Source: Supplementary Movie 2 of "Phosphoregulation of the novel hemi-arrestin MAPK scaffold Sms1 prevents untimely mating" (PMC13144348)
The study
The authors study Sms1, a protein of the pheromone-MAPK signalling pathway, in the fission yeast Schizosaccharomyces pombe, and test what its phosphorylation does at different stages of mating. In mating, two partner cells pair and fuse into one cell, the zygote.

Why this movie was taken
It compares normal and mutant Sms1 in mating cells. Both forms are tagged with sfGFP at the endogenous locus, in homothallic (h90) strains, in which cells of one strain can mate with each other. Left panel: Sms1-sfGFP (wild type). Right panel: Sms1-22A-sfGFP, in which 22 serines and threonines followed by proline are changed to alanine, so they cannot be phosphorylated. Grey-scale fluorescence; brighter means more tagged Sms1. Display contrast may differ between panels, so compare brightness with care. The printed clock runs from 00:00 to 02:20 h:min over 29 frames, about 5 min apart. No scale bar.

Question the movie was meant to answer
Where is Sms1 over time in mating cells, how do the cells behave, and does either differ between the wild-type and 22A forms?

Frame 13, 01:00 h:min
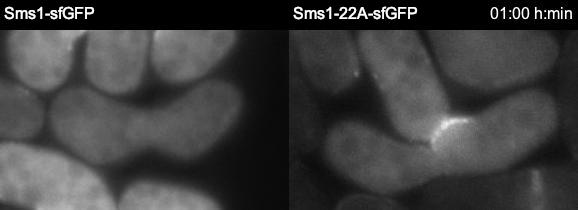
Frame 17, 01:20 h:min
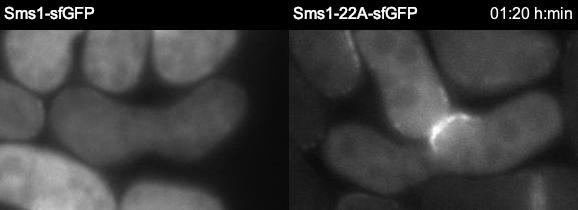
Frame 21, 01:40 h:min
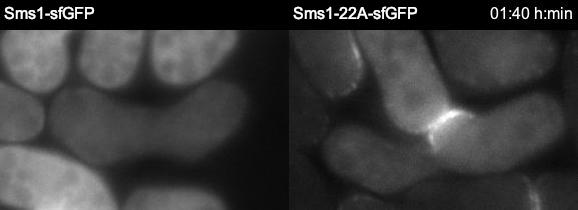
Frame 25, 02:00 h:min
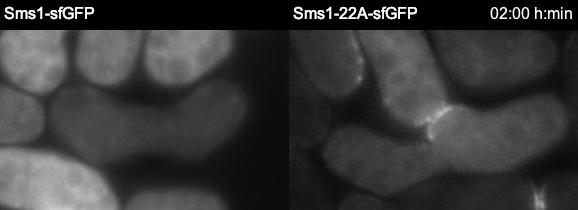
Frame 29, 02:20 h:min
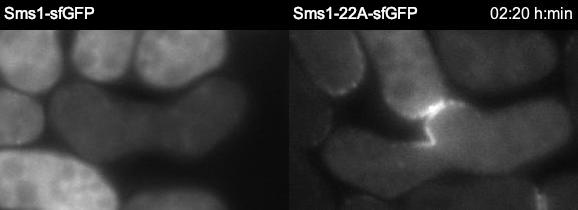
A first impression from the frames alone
Sms1-22A builds a continuous V-shaped line in the neck crook without a touching partner. Frames: the inner arm brightens toward the crook, turns onto the other lobe by 02:10, and is a continuous line by 02:20 beside a dark, cell-free gap. Inference: pheromone from three surrounding cells, or the zygote's own, may collect in this pocket; alternatively the concave neck membrane or residual fusion machinery recruits Sms1. In mei2 mutant zygotes, neck-region projections have been reported, so the neck may be a favoured site when the block to mating fails. No projection is visible here yet.

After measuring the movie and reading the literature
Mutant scaffold spreads into the zygote's neck notch
In the one mutant fission-yeast zygote filmed, a mating patch that failed to switch off extended in the last 15-20 minutes around the notch of the old mating neck and onto the other half of the zygote, along membrane that faces an empty gap but is continuous with a patch touching a third cell.

What is missing comes first. This is one zygote (1 of 1 mutant, against 0 of 1 wild-type); the other movie has no zygotes; no pheromone-receptor or isolated-zygote test exists here; and my test of the simplest mechanism came out against it.

After normal mating the zygote dismantles its mating machinery. The wild-type zygote here does so: Sms1 at the neck falls from 1.74 times cytosol to about 1.1 within 15 min and does not return, in line with the paper's n=14. The 22A zygote keeps a patch, as the authors report.

The V-shaped line is real. From frame 26 signal turns the notch and extends onto the other lobe, which rises from 1.26 to 2.38 times cytosol between frames 25 and 29 while the same lobe's edge elsewhere stays near 1.0. A second, ridge-height measure agrees (0.15 to 0.69). The gap is darker than zygote cytosol. A small rise in edge sharpness in frame 28 is gone by frame 29, when the arm is still high.

Three corrections follow. The inner arm was not built at the end: it was brighter at frame 19, dimmed, and recovered; part is probably membrane exposed as the third cell's margin lifted about 14 pixels. A weaker left mark existed at frames 8-9, when the third cell sat on the neck. And the line is continuous with the third-cell contact, so only the left arm and vertex lack a touching partner.

I first read this as overflow from a recovering patch. Over frames 10-29 the left arm does not follow patch size (Spearman 0.04); an equally large patch in frames 21-23 had no left arm, and only frames 24-29 agree. So the patch seems to have shifted where it spreads rather than merely grown. Redistribution of a persistent patch stays the best reading, at 0.5. Residual neck cues, trapped or self-made pheromone, and curvature are all untested. The unmarked convex side argues against a whole neck ring.

Fig. 6G at 140 min shows the V without comment. The nearest work, PMC7815208, describes persistent Scd2 and Myo52 patches and projections at the fusion neck of mei2 and mei3 mei2 mutant zygotes, and proposes autocrine signalling. What is left as new is Sms1 itself turning the notch onto both lobes in one 22A zygote: a new case of a known kind.

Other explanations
(a) The old neck is itself a favoured site (residual neck cues). For: Scd2/Myo52 patches and projections at the neck in mei2 and mei3 mei2 mutant zygotes; the mark appears twice at the same place; the left arm is independent of patch size. Against: convex side unmarked; the first mark coincided with third-cell contact. Untested. 0.22. (b) Pheromone trapped in the notch, or curvature. For: only the concave side is marked. Against: the notch was concave for over 1 h without a left arm and the gap was opening, not closing. Untested. 0.16. (c) Optics: out-of-focus third-cell process, tilted membrane, focus shift. For: DeltaVision imaging, saturated neighbouring patch, small sharpness rise in frame 28 and convex-neck drift. Against: dark gap, sharp ridge, flat control edge, arm still high in frame 29 when sharpness has returned. 0.1.

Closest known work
Nearest: PMC7815208 (opened, keyword passages). Same: failed mating block, Scd2 and Myo52 patches that frequently fail to disassemble, projections from the fusion-neck region in mei2 and mei3 mei2 mutant zygotes; autocrine signalling proposed, 'not formally' shown. Different and left as new: Sms1 phosphosite mutant, Sms1 itself as marker, a third cell on the same patch, and a line turning the concave notch onto both lobes, in 1 zygote. PMC13144348 (source, opened): same zygote, described as polarised towards partners. PMC13108886 (opened, passages): ras1.G17V prolongs cortical Cdc42-GTP, which wild type loses on fusion; no notch line in the passages read. PMC6070293 (not opened, abstract opening): exploring patches stabilise towards a partner.

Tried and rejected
Left arm as overflow of a bigger patch: not supported, Spearman 0.04 over frames 10-29. Inner arm 'built' at the end: rejected, brighter at frame 19. 'No touching partner' as proof of no third-cell influence: rejected, V continuous with the contact patch. Duplicate or spliced frames: rejected, frame differences 3.9-5.6. Focus: a small sharpness rise in frame 28 only, not matched by the arm's fall in frame 29. Bleaching or display drift: would not raise one arm while cytosol falls and the control edge is flat. Gap segmentation is threshold-sensitive when the gap is narrow; only the upper-edge shift is used. My first claim that arm and patch rise together holds only for frames 24-29.

